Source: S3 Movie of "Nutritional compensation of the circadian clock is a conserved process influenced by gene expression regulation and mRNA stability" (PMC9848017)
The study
The authors screen gene knockouts of the filamentous fungus Neurospora crassa for effects on nutritional compensation, the property of keeping circadian period length nearly the same across nutrient levels.

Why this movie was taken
It shows a knockout from the screen, Δset-2, which lacks a histone H3 K36 methyltransferase. The strain carries luciferase driven by the frq clock box, so light reports clock-controlled transcription. Cultures grow along race tubes (long tubes of solid medium), where the growth front keeps meeting fresh medium. After constant light at 25°C they were moved to constant darkness (DD) and imaged by CCD camera, a 10-15 min exposure every hour. A (top): zero nutrients, 0% glucose and 0% arginine, blue plot. B (bottom): high nutrients, 0.5% glucose, yellow plot; the caption says 0% arginine, but the related figure says 0.17%, so this is unsure. Each grey strip is a tube; the plot below is background-corrected luminescence against hours in DD. No length scale is given.

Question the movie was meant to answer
How does luminescence from this mutant change over time on each medium, and is there a rhythm?

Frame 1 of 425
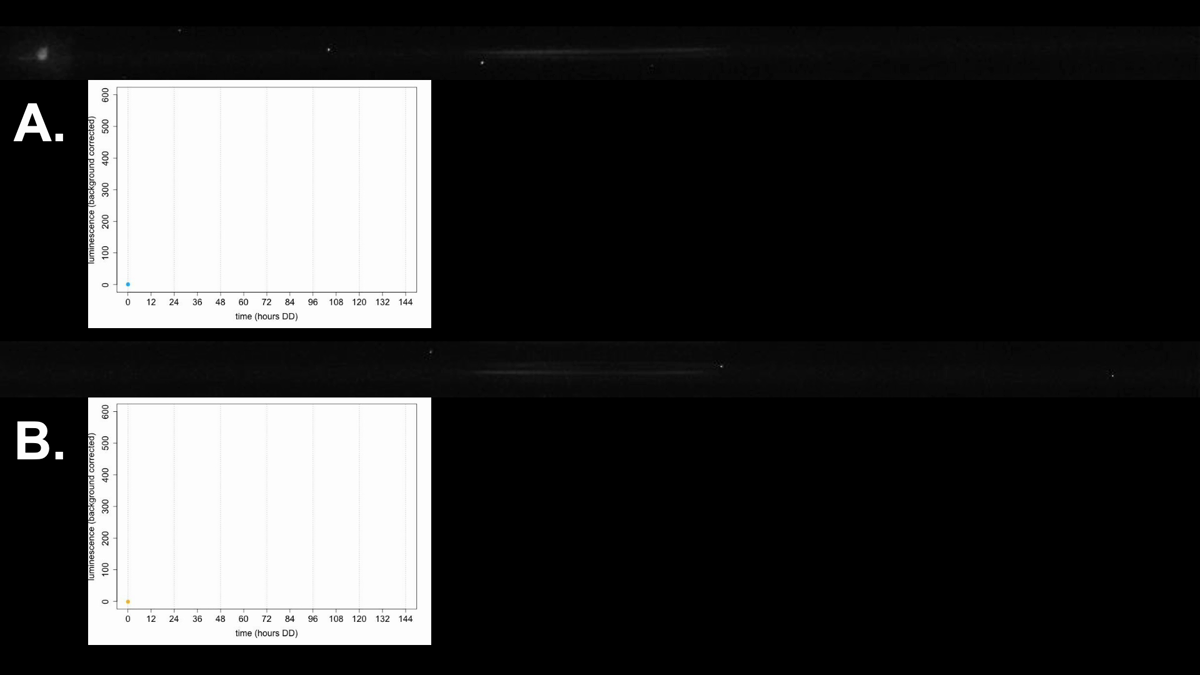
The system is a *Neurospora* mycelium whose hyphae extend along the tube onto fresh agar, each carrying a transcriptional clock. In wild type, the White Collar complex (WC-1/WC-2) binds the *frq* clock box and drives *frq*. FRQ protein, with FRH and casein kinase 1, then inhibits the complex until FRQ is phosphorylated and inactivated, giving a cycle of about 22 h. Here the clock box drives luciferase, so light reports that promoter activity, although total signal also depends on how much living mycelium is present and on its ATP, oxygen and luciferin supply.

Δset-2 lacks an H3K36 methyltransferase. Other work links the SET-2 pathway to restraining WC-independent *frq* transcription (PMC6152987). Losing it could therefore make FRQ that ignores the cycle and keeps holding the complex back, which would flatten this reporter more readily than brighten it. The test is whether output cycles, and whether starvation or glucose changes it.

The cultures are now at 0 h DD. The light-to-dark transfer normally sets a common phase, with FRQ made in the light holding the White Collar complex back. Both corrected traces start near zero. The starved tube has a small glow at one end, probably the inoculum; the glucose tube shows no clear equivalent. Low signal could reflect sparse mycelium as easily as a repressed promoter, and one time point cannot show rhythm.

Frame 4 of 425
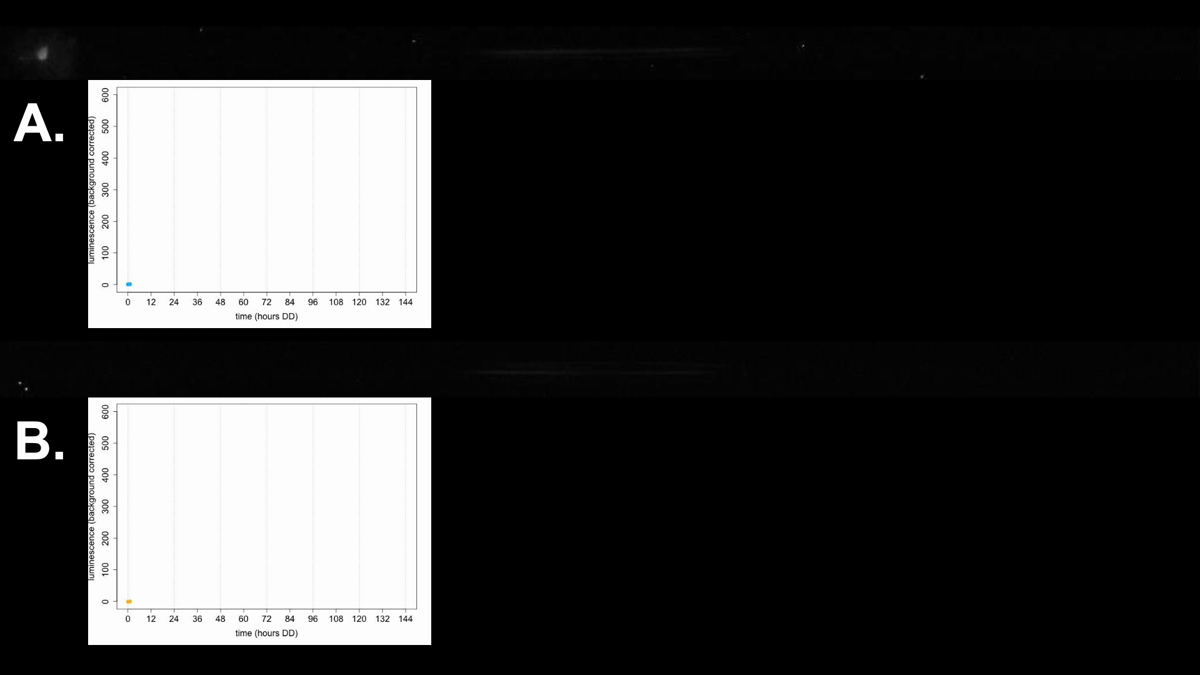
Neither culture has visibly changed its clock-box output. About one hour into darkness, the second plotted point in each tube still lies near zero, and the starved mycelium keeps its small glow at the probable inoculum. A very faint sheet of hyphae already surrounds that glow and reaches a little way along the tube, so here at least the low signal means dim mycelium, not absent mycelium. The dimming since the first image affects the whole background of both tubes and leaves the corrected traces flat, so it is not evidence that the promoter is shutting down.

An hour is short for this system. In wild type, FRQ made in the light must be progressively phosphorylated and inactivated over many hours before the White Collar complex can drive a new round of *frq* transcription. Luciferase already made can also outlast a change at the promoter. A flat start is therefore expected whether or not Δset-2 has a working rhythm. In the glucose tube no mycelium can be made out, so a repressed promoter and too little mycelium to detect cannot yet be separated there.

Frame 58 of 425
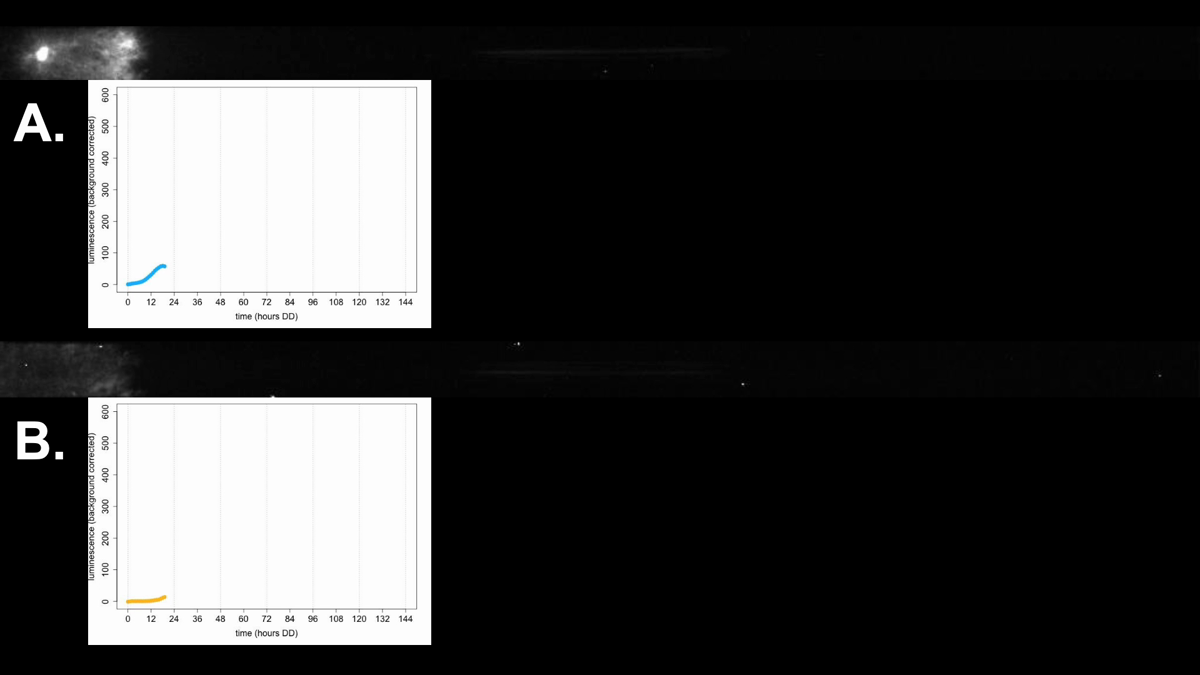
Clock-box output has switched on in both cultures, earlier and more strongly under starvation. The starved trace climbs steeply after about 8 h in DD and levels off near 60 at 17-18 h, while the glucose trace stays flat until about 13-14 h and has reached only about 10-15 by 19 h. The likely cause is that FRQ made in the light has been inactivated, freeing the White Collar complex to drive the promoter. In wild type, *frq* transcription also rises to a first peak in this window.

Growth contributes: the glow now spreads from the presumed inoculum, supporting that identification. Yet the lit mycelium reaches about equally far in both tubes, so extent alone cannot explain the dimmer glucose culture. Its promoter may be released later, or its luciferase may have less oxygen or luciferin per hypha. The starved plateau, with the front still advancing, hints that output per hypha is falling as feedback returns. One rise without a clear fall is not yet a rhythm.

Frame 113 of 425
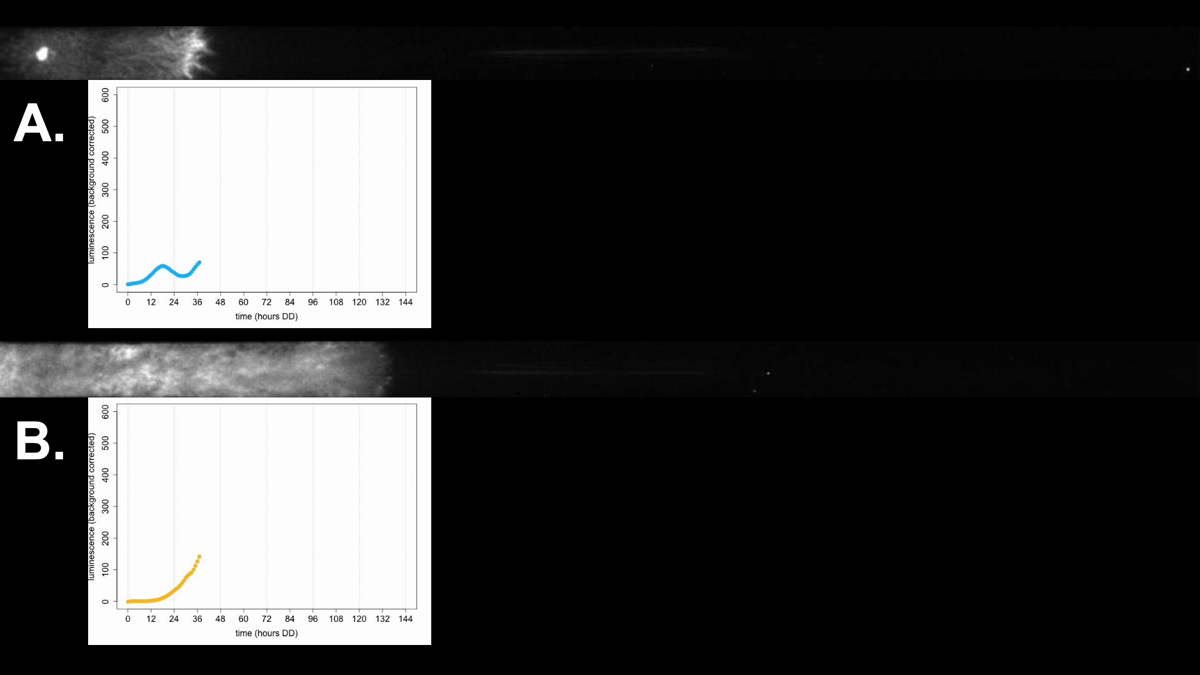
Under starvation, the clock feedback appears to have closed a first cycle. Clock-box output peaks near 60 at about 18 h, falls by roughly half to a trough at 28-29 h, then climbs to about 70 by 37 h. The mycelium keeps its ground and creeps forward during the fall, and hyphae back to the inoculum dim and rebrighten with the front, so light per hypha dropped, most simply through lower promoter activity. Newly made FRQ probably repressed the White Collar complex and is now being inactivated. The second rise is strongest in branching hyphae at the front, so new growth contributes. Residual light at the trough is expected: ordinary luciferase is stable in *Neurospora* and gives even wild type only about a twofold swing (PMC3877077).

With glucose, output climbs to about 140 without a trough, only hesitating near 31-33 h, when a small bright patch flares and fades in the oldest mycelium. The front advances about four times as far, and older mycelium also brightens, so growth is not the whole explanation. The study's wild-type tube on glucose behaves differently: it crests at about 22 h and dips by 28 h while growing. Weakened feedback in Δset-2 would fit, though a shallow rhythm could still lie under the rise. A second starved peak is needed to estimate period.

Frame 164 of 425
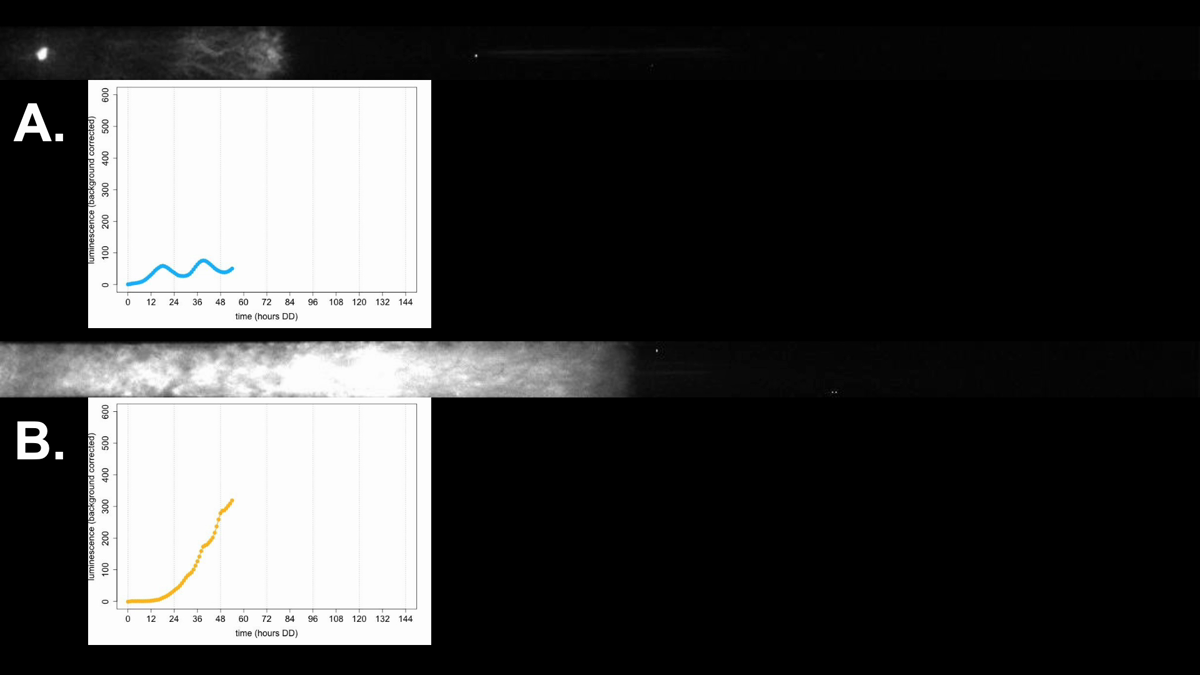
Under starvation, the clock feedback has now closed a second cycle. Clock-box output peaks near 75 at about 39 h, falls by half to a trough near 50 h, and is climbing again by 54 h. Both peaks and troughs are roughly 21-22 h apart, close to the wild-type period, so starved Δset-2 can still repress and release the White Collar complex. Hyphae keep advancing during the fall, and stationary mycelium back to the inoculum brightens and dims in step, so the whole colony shares one phase. The new rise is again strongest near the front, while mycelium behind stays dimmer than at 37 h, perhaps because it is exporting cytoplasm and resources forward.

With glucose, output more than doubles to about 320 without a trough, whereas the study's wild-type tube on glucose loses half its light between about 40 and 50 h while still growing. The hesitations in Δset-2, near 40 and 50 h, match local events. At 37-40 h a bright patch sweeps from older mycelium back toward the inoculum end, four to five times as fast as the front advances, and fades; at 48-50 h a darker gap opens just behind the brightest mycelium. Such speed suggests a change in oxygen or metabolism more than a clock phase, but nothing here reports the cause. The front advances about three and a half times as fast as the starved one.

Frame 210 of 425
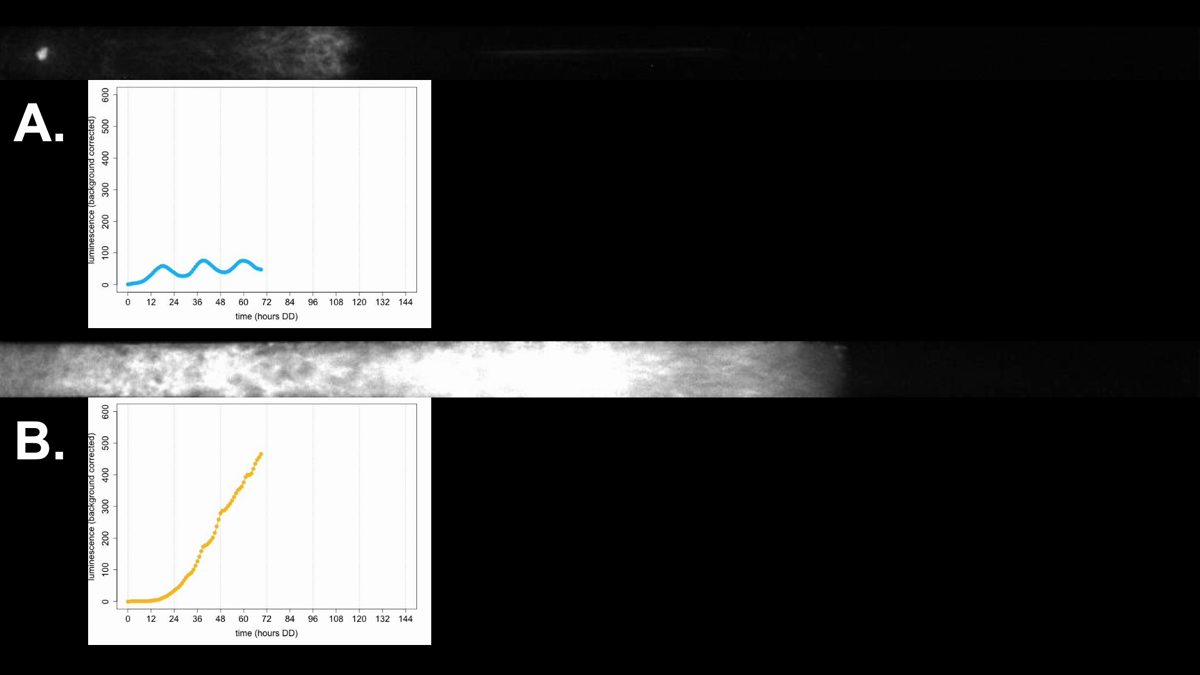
Starved Δset-2 has peaked a third time, so its clock feedback persists. Clock-box output crests near 75 at about 60 h, 21 h after the second peak, then falls to just under 50 by 69 h. The leading hyphae brighten and then dim while still advancing, which again points to repression of the White Collar complex rather than lost growth. Mycelium near the inoculum crests at the same time but at only about half its former brightness, so the colony's peak does not exceed the last one although the colony is longer.

With glucose, output rises almost linearly to about 465, with another brief hesitation near 63 h, as a dark gap reopens behind the brightest mycelium, but no trough. The front still advances about three times as fast, and the brightest mycelium forms a band that trails it at the same speed, reaching about where the front stood 16 h earlier. Light there appears to follow hyphal age, perhaps through thickening or luciferase build-up. The oldest mycelium, at the inoculum end, departs from this: it brightens by about a third from 53 h to about 61 h, then loses that gain by 69 h, close in time to the starved crest. One local swing could be a clock or a passing metabolic change, but it is hidden in the total by the bright band.

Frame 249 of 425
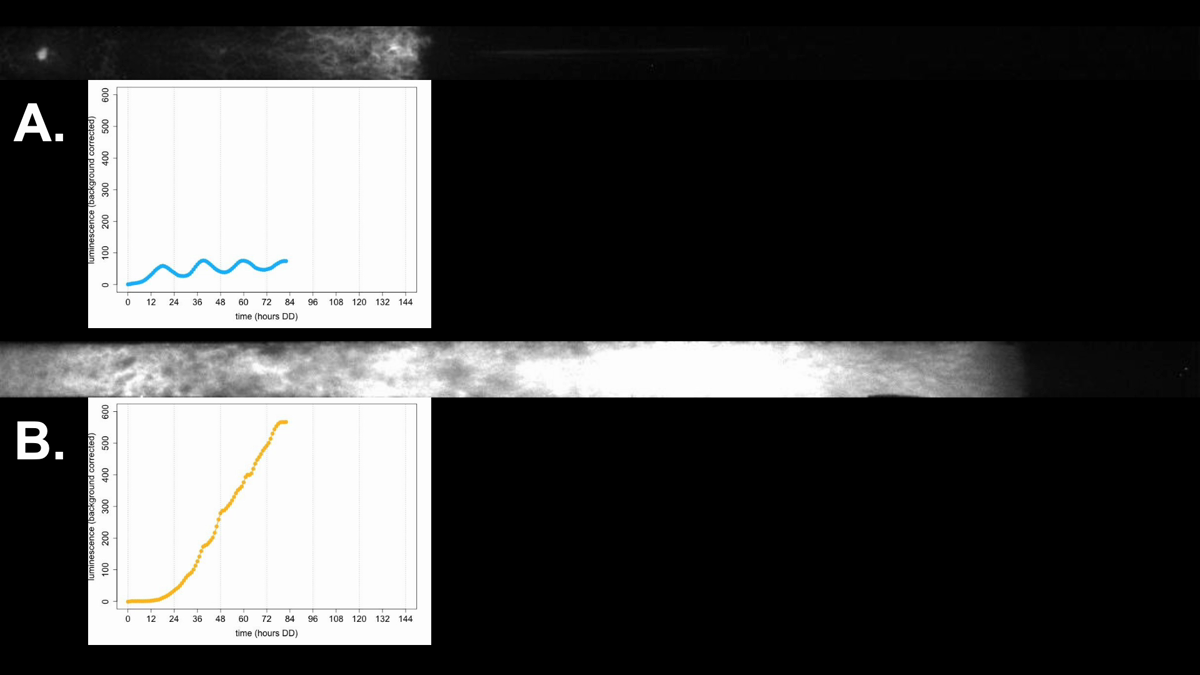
Starved Δset-2 has entered a fourth circadian upswing. Clock-box output bottoms near 47 at about 71 h, 21 h after the previous trough, then climbs to about 75 and is levelling by 82 h, probably cresting. Light again returns most strongly in the hyphae just behind the front, so the White Collar complex is still being repressed and released. This trough loses only about a third of the preceding peak, where earlier ones lost half. Older hyphae, now a longer and only weakly cycling stretch, add steadier light; retained luciferase or weaker repression is also possible.

With glucose, output climbs to about 565 and then flattens from roughly 79 h, although the front keeps advancing about 2.5 times as fast as the starved one. The bright band moves forward with it, while mycelium some way behind grows dimmer and patchy. Light lost there, perhaps as local glucose, luciferin or oxygen runs down, probably now offsets new growth. At the inoculum end the oldest mycelium instead brightens by a third, from a low at about 71 h to a crest at about 79-80 h, some 18 h after its last one. Two local crests at that spacing hint at a clock in mycelium the band does not reach; the flattening of the total is still too brief to count as a circadian peak.

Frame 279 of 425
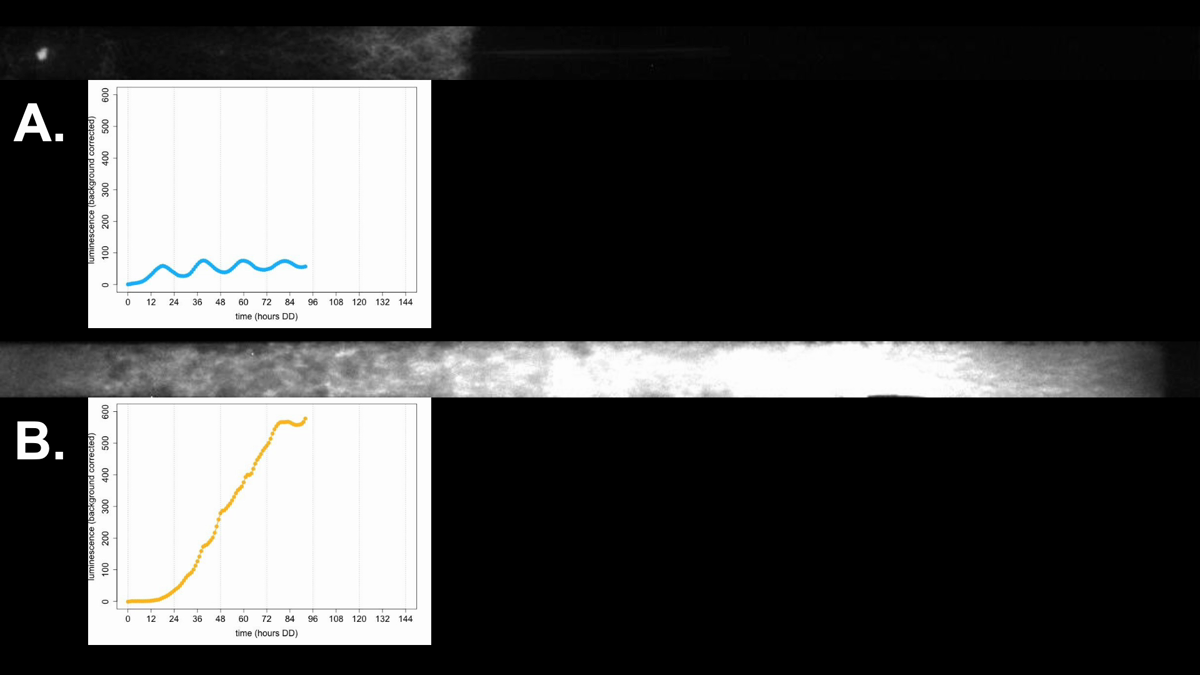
Starved Δset-2 has completed its fourth peak, and its feedback is repressing the clock box again. Output crests near 75 at about 81-82 h, roughly 21 h after the third peak, then falls to about 55 by 91 h. The leading hyphae dim while still advancing, so they are losing promoter activity, not ground. Each trough sits higher while the peaks hold steady, so amplitude is shrinking. The youngest hyphae themselves now fall by only about a third where they once fell by half, so added light from older mycelium is not the only cause; residual luciferase, loss of synchrony or weaker repression remain possible.

With glucose, output stays near 560-575 until about 91 h, with a dip of only 1-2%. The front advances nearly three times as fast as the starved one, and the bright band follows it while older mycelium dims behind. New and lost light therefore roughly cancel, which explains the plateau in the total. The oldest mycelium, at the inoculum end, loses more than half its light between about 80 and 92 h, together with the starved fall, but mycelium ahead of it dims too, so ageing or exhaustion could explain this as well as repression. Both traces tick up in the last hour, so a shared imaging effect is possible and neither turn is yet secure.

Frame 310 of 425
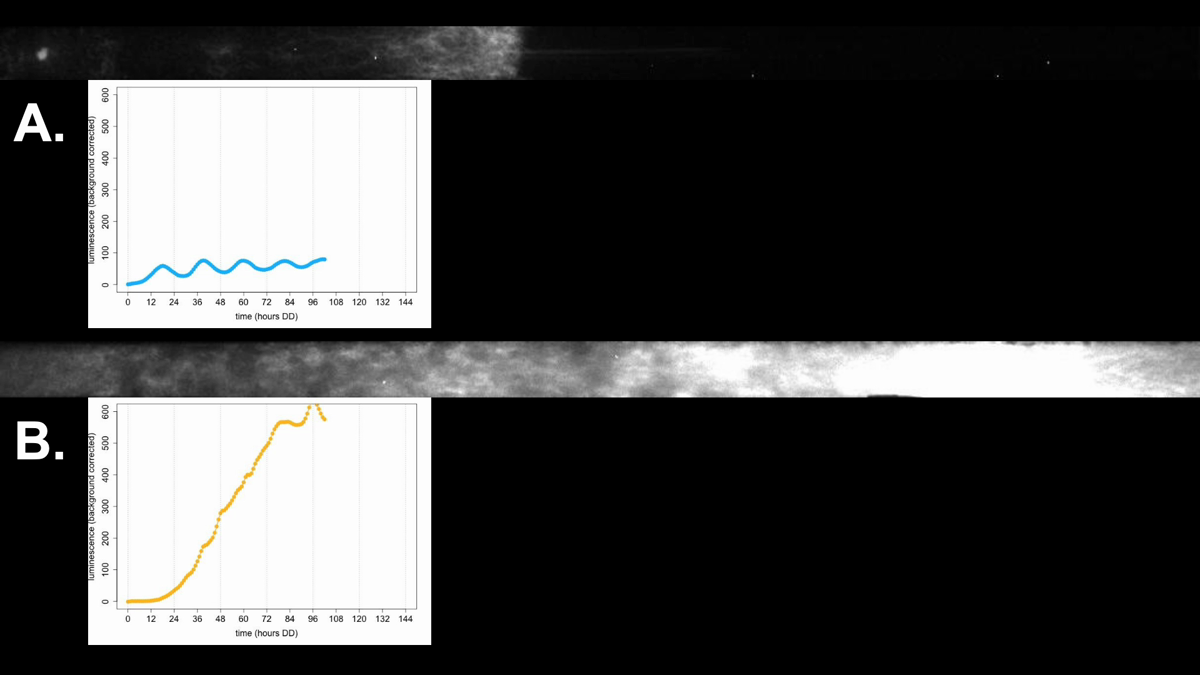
Starved Δset-2 has begun a fifth circadian upswing. Clock-box output climbs from a trough near 55 at about 91 h, 20 h after the previous one, to about 80 and is levelling by 102 h. The turn I called insecure is therefore real. The leading hyphae brighten most while older mycelium stays dim, so the White Collar complex is probably still being released from FRQ repression mainly in young growth. The high peak argues against general exhaustion.

With glucose, output rises past the top of the axis near 96 h, then drops to about 575. The fall begins about when the front passes the end of the imaged strip. The bright band keeps moving forward, but mycelium behind it dims, so old light is being lost while the newest growth is no longer counted. This fall need not mean clock repression. Even so, the oldest mycelium, at the inoculum end, turns up slightly from about 92 h to a small crest near 97-100 h, its third about 18-20 h apart, and a few patches farther along also stop dimming. A weak, damped clock there is possible. Because newest growth is now outside the strip, total glucose output alone is weak evidence for or against a rhythm; the behaviour of fixed stretches of mycelium is more telling.

